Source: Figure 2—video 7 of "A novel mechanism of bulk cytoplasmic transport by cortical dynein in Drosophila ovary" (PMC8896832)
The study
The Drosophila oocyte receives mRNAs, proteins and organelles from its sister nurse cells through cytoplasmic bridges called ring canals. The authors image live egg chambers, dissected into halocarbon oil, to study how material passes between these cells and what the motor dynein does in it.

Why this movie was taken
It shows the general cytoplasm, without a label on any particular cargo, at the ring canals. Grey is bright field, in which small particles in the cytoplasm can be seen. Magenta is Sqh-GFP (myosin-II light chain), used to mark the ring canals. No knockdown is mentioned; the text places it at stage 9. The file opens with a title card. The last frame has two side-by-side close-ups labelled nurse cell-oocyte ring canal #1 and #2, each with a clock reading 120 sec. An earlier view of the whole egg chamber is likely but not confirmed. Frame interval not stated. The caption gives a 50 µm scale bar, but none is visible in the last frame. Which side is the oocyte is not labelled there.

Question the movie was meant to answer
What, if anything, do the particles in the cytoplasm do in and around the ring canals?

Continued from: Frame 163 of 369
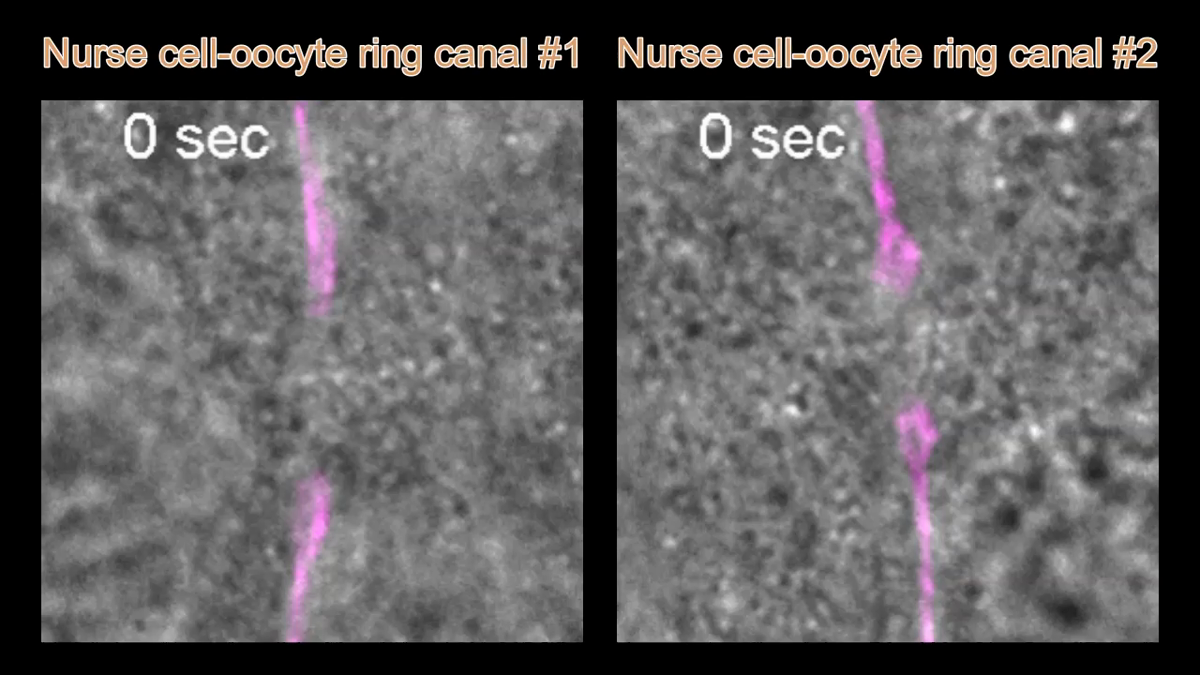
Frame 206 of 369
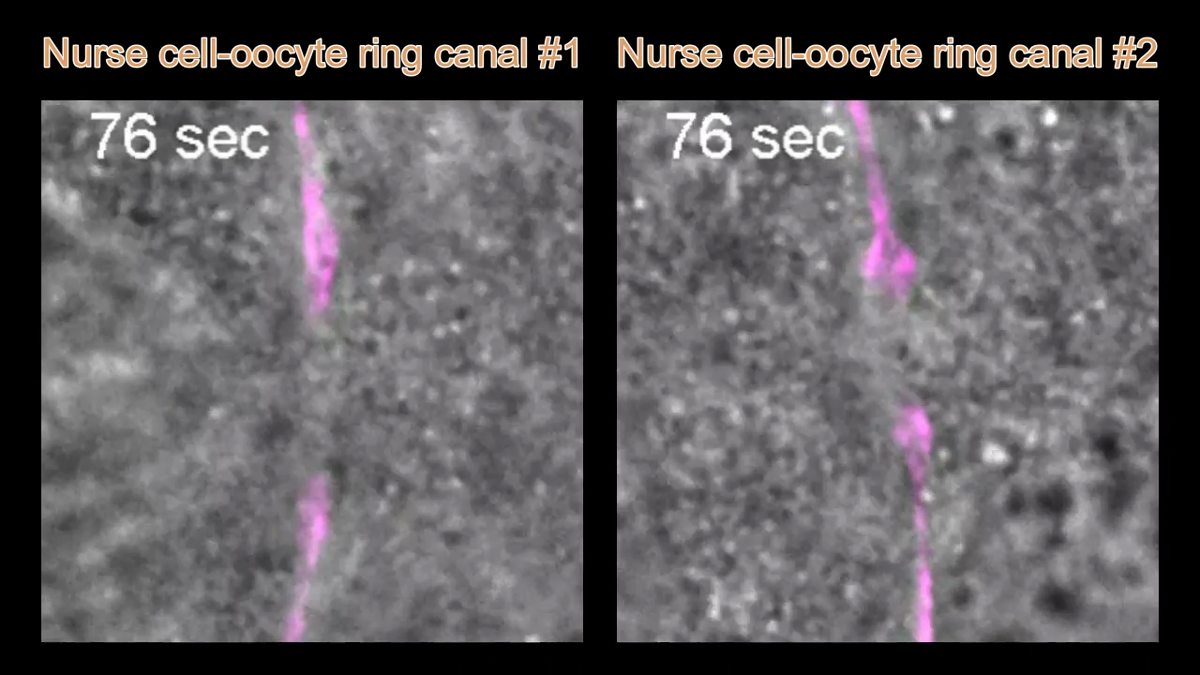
Cytoplasm is flowing through both canals from nurse cell to oocyte while the canals themselves hold still. Over these 76 seconds, fine particles in each opening shift together toward the oocyte, most of them in the same direction between samples 2 seconds apart. Motion in the openings is roughly one opening's width every 50 to 70 seconds. It is slower in the nurse-cell cytoplasm just upstream and slows again as particles spread into the oocyte. That is the pattern expected when a fluid is funnelled through a narrow opening, and it argues against a few motor-driven runs.

Neighbours soon lose their arrangement. At canal #2 the bright upstream cluster is nearly in place at 4 seconds but unrecognisable by 18, and canal #1's starting row is gone. Mixing and movement out of focus probably contribute, so few particles can be followed far.

The Sqh-GFP rims shift by only a few percent of the opening and keep their spacing, and cortex beside the openings shows no such shift, so drift cannot explain the flow. The rims show no sign of squeezing cytoplasm through; any push probably arises elsewhere.

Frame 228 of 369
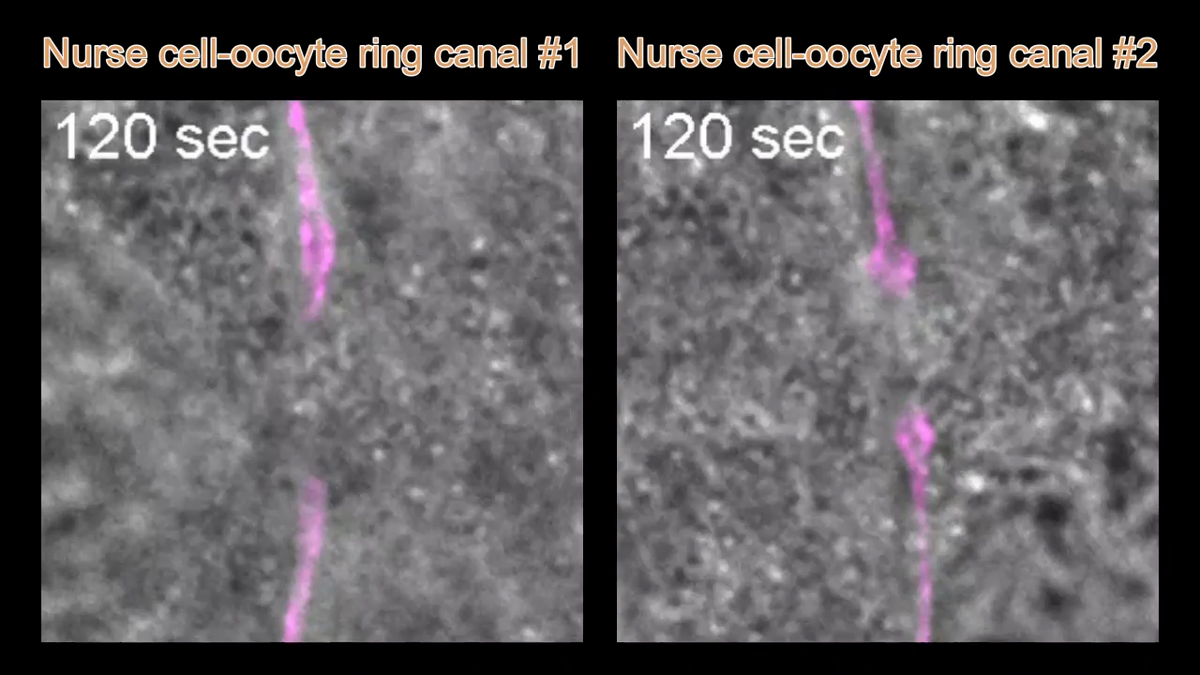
Flow toward the oocyte continues at both canals through a second minute, so this is not a brief surge. Particles in the openings and just beyond them still move together into the oocyte, with no clear loss of speed. The openings keep nearly the same width. Sqh-GFP at canal #1's lower rim falls to about two-thirds of its level at 76 seconds while the upper rim stays about as bright. General bleaching would not do that, so tilt or focus is likely; a local loss of myosin is possible. Either way, no constriction paces the movement.

The nurse-cell cytoplasm at canal #2 does not move as one body. Material in line with the opening heads into it, while material facing closed cortex on either side drifts slowly away from the border, and a darker patch there stays recognisable throughout. Passive drainage toward a hole should draw from all sides, so this probably means the nurse cell is also being stirred from within, although depth could confuse a single plane.

At canal #1 the smooth nucleus persists, leaving cytoplasm to pass round its edge.

Coarse, probably yolk, granules remain on the oocyte side, with no sign of backflow.

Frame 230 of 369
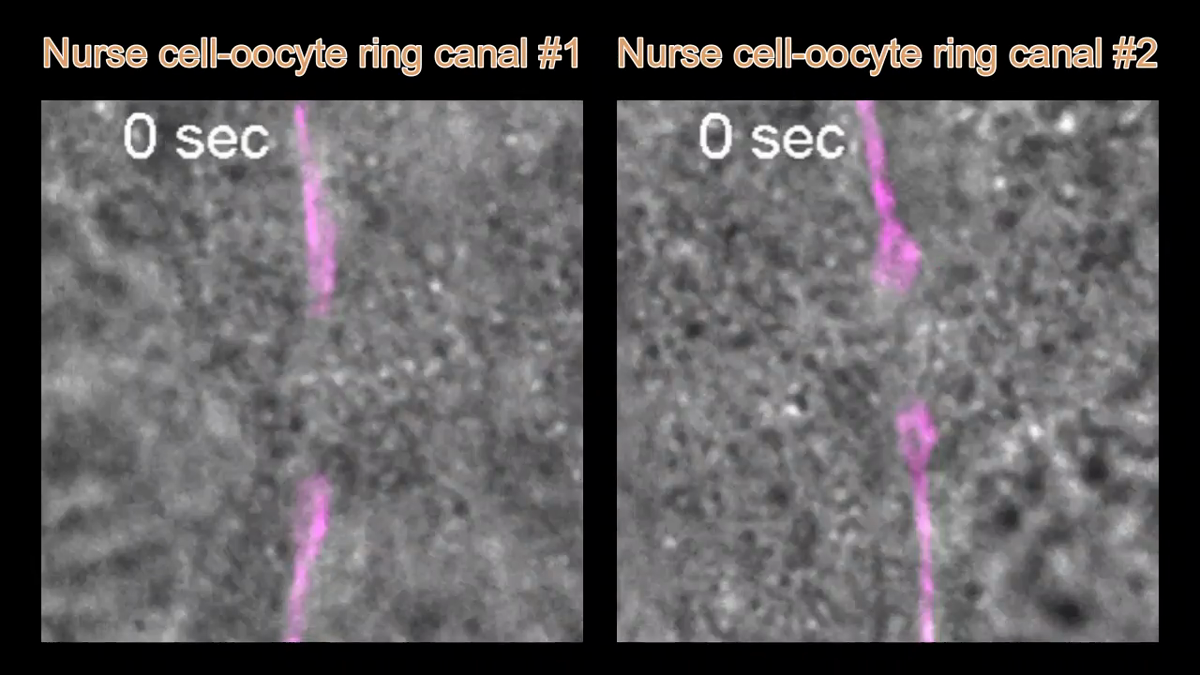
The clock has returned from 120 to 0 sec and the starting particle pattern has reappeared, so the recording is replaying. The cytoplasm has not reversed, and the sudden change in every particle is not a surge.

The replay sets start beside end. Across two minutes of flow into the oocyte, the row of bright particles in canal #1 and the cluster upstream of canal #2 were replaced, yet both openings kept nearly the same width. The canals thus act as stable passages through which cytoplasm moves without the rims constricting.

The rims are not wholly unchanged. By 120 sec, canal #1's upper end had resolved into two myosin strands around a dimmer centre, resembling canal #2, while its lower end had lost about half its Sqh-GFP. Opposite changes at the two ends of one rim fit a slight tilt or focus shift better than bleaching. On canal #2's oocyte side, the cytoplasm near the lower rim looks more streaked at 120 sec than at 0, although the largest dark granules are still there. Oocyte stirring or defocus could explain that.

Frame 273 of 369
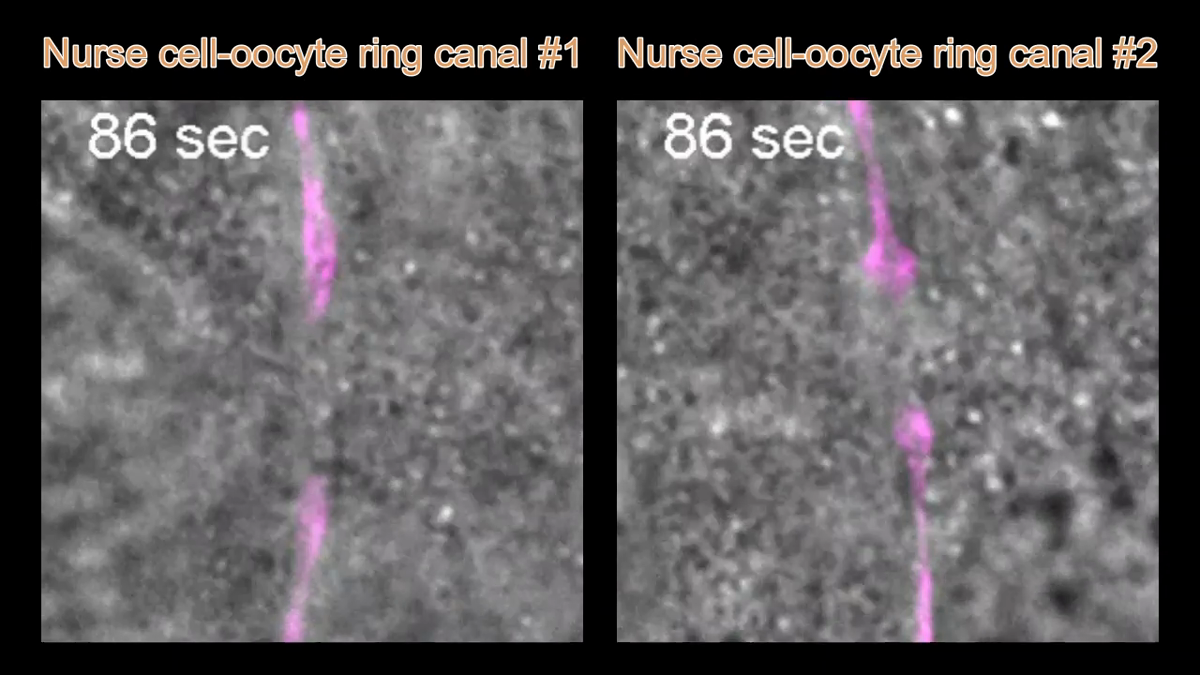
The replay shows cytoplasm entering the oocyte through both canals as a slow jet. Particles move fastest in the opening, then lose speed as they fan out: beyond canal #2 they slow to less than half, while beyond the wider canal #1 they keep half or more of it. Slowing of this kind is what spreading into a larger space should produce, and it carries many different particles along together.

The jet does not sweep the coarse, probably yolk, granules away. Those beyond canal #2's lower rim hold nearly the same arrangement through these 86 seconds, with little net movement, while fine particles in line with the opening stream past. The granules lie off the jet's axis, so they may sit in slack cytoplasm beside it, or be held by a meshwork in the oocyte.

Canal #2's myosin changes its pattern between samples: the upper rim now shows two brighter lobes and the lower rim's dim centre is harder to see. The opening keeps its width, so tilt or focus is likelier than constriction.

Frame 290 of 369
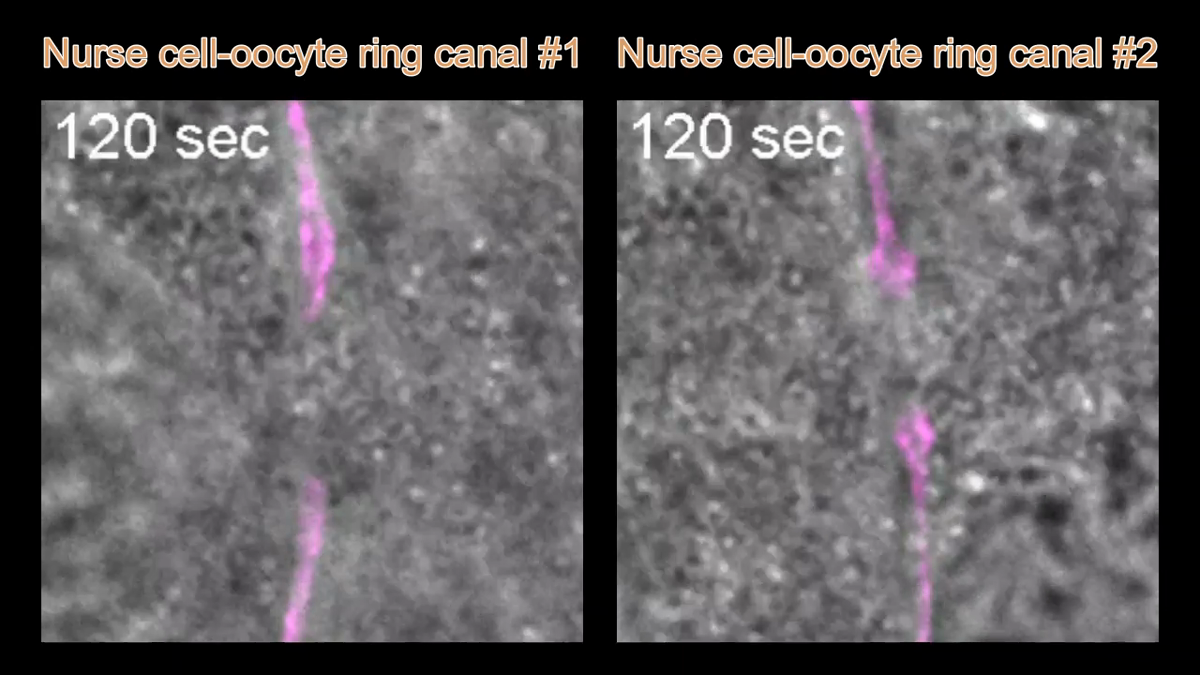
Cytoplasm keeps entering the oocyte through both canals over the last 34 seconds of the replay, with no clear slowing, while each opening keeps its width. Two minutes of steady inflow suggests a sustained drive rather than single contractions of a nurse cell, which should come as pulses.

Movement within the nurse cell stays uneven. At canal #2, a dark patch facing closed cortex is still recognisable at about 114 seconds and changes shape only near the end, while the grains in the opening change between samples and travel toward the oocyte.

Beyond that canal, the large dark, probably yolk, granules in the oocyte mostly hold their places, so incoming cytoplasm is passing beside them rather than pushing them steadily deeper. The streaked texture around them appears only between 112 and 120 seconds, which fits a focus shift better than gradual shearing by flow.

Canal #2's lower myosin rim again shows a clear dim centre, so its earlier blurring was probably a focus fluctuation, not remodelling. Collective, one-way movement without rim constriction is what advection predicts.

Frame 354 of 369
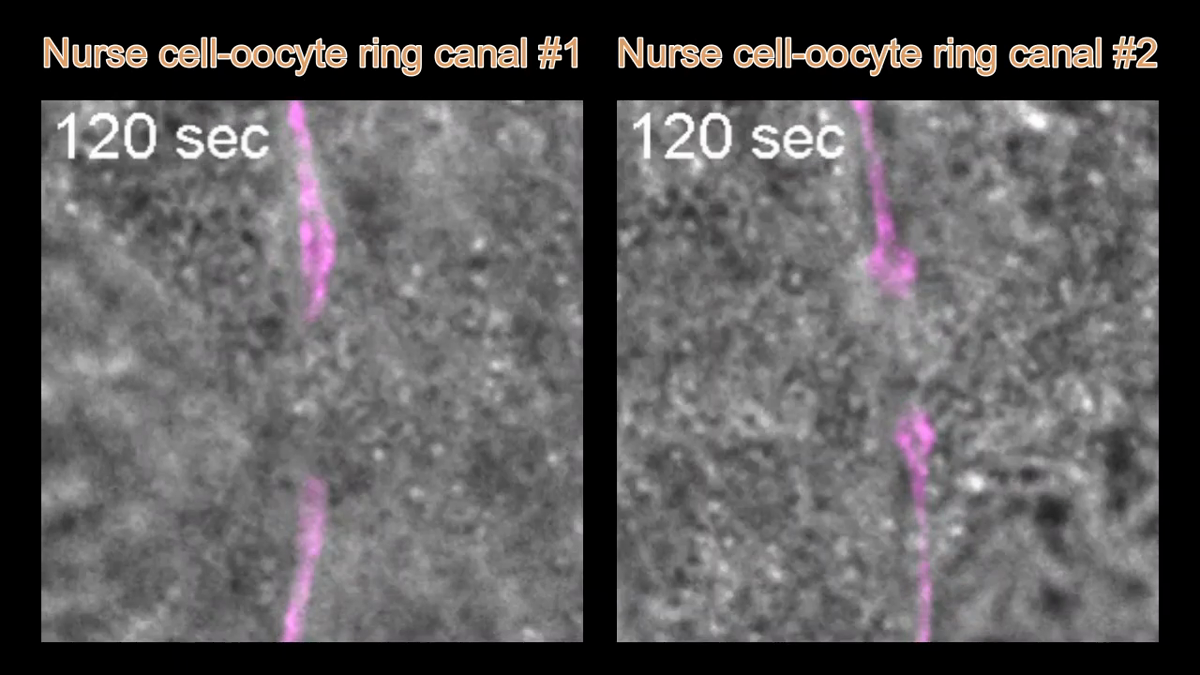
The nurse cells and oocyte show no new biological change. The recording has played a third time and is held at its 120 sec frame, so the stillness does not mean the cytoplasm has come to rest.

Over two minutes, fine cytoplasm flows from nurse cell to oocyte through two open canals, fastest in the openings, while the Sqh-GFP rims keep their spacing. That supports advection and argues against rim constriction as the pump. Having two canals, each beside a different nurse-cell nucleus, show the same direction makes a chance current in one cell unlikely.

The driver is not shown here. Pressure from the nurse cells could push cytoplasm through; so could dynein anchored at their cortex, sliding microtubules that drag cytoplasm along, which would move cargo without dynein gripping each piece. The off-axis drift inside the nurse cell at canal #2 fits internal stirring somewhat better than simple squeezing, but that is a guess. Neither dynein nor microtubules are labelled in this movie, and no knockdown tests the choice.

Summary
Nurse cells supply the oocyte through ring canals, openings left by incomplete germline divisions. The overview, a held image, shows nurse cells still large, with round nuclei and abundant cytoplasm, beside an oocyte packed with coarse, probably yolk, granules. In the close-ups, Sqh-GFP lines the border between them and ends at a gap at each canal, where granular cytoplasm continues from cell to cell.

Between 0 and 120 sec, fine particles at both canals move together from nurse cell to oocyte. They are slower upstream, fastest in the opening, at roughly one opening's width every 50 sec at canal #2 and every 90 sec at the wider canal #1, and slower again as they fan out in the oocyte. The flow persists without clear slowing, while the rims keep nearly the same spacing. Large granules beside the flow at canal #2 hardly move. Later frames replay these two minutes twice and then hold the last frame. Nurse-cell pressure or microtubules moved by cortical dynein could drive the flow; this movie tests neither.

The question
Answered for direction and for collective movement. Particles in and around both canals are carried into the oocyte for the whole two minutes. Near the openings, 22 of 28 bright spots followed at canal #1 and 14 of 16 at canal #2 moved toward the oocyte, and only two at each moved back. Neighbouring particles share the motion, the cortex and rims do not, and shuffling the order of the images abolishes it, so drift of the egg chamber or random mixing cannot explain it. Frames 168–228 (0–120 sec) carry this evidence. It fits advection, the authors' term, better than a few motor-driven runs. Arrangements scramble within seconds, so no single particle was followed from well inside the nurse cell to well inside the oocyte. No scale bar is visible, so true speed is not known. Frames 12–147 (title and overview) and 354 (held last frame) add no evidence of motion.

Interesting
1. Inflow at canal #2 passes beside coarse oocyte granules without displacing them. They may lie in slack cytoplasm off the axis of the flow, or be held by a meshwork in the oocyte. Their stillness is clear; the cause is a guess. Label yolk and actin and track both while flow is blocked.

2. Nurse-cell cytoplasm in line with canal #2 heads into the opening, while cytoplasm facing closed cortex drifts slowly away from the border. Simple squeezing should draw from all sides, so the cell may be stirred from within, perhaps by moving microtubules. Confidence is moderate because only one plane is seen. In a companion movie of the same study, mitochondria near the canals of a dynein-depleted egg chamber showed no net displacement, while in a myosin-II-depleted one they still moved into the oocyte, which favours dynein. Map velocities in three dimensions in both knockdowns.

3. Sqh-GFP at canal #1's lower rim falls to about half over two minutes while the upper rim does not, and at canal #2 it outlines a dimmer centre. Myosin may border an actin-rich rim rather than fill it. The dimming is measured, but tilt or focus is its likeliest cause. Image Sqh-GFP with actin and membrane markers in three dimensions.

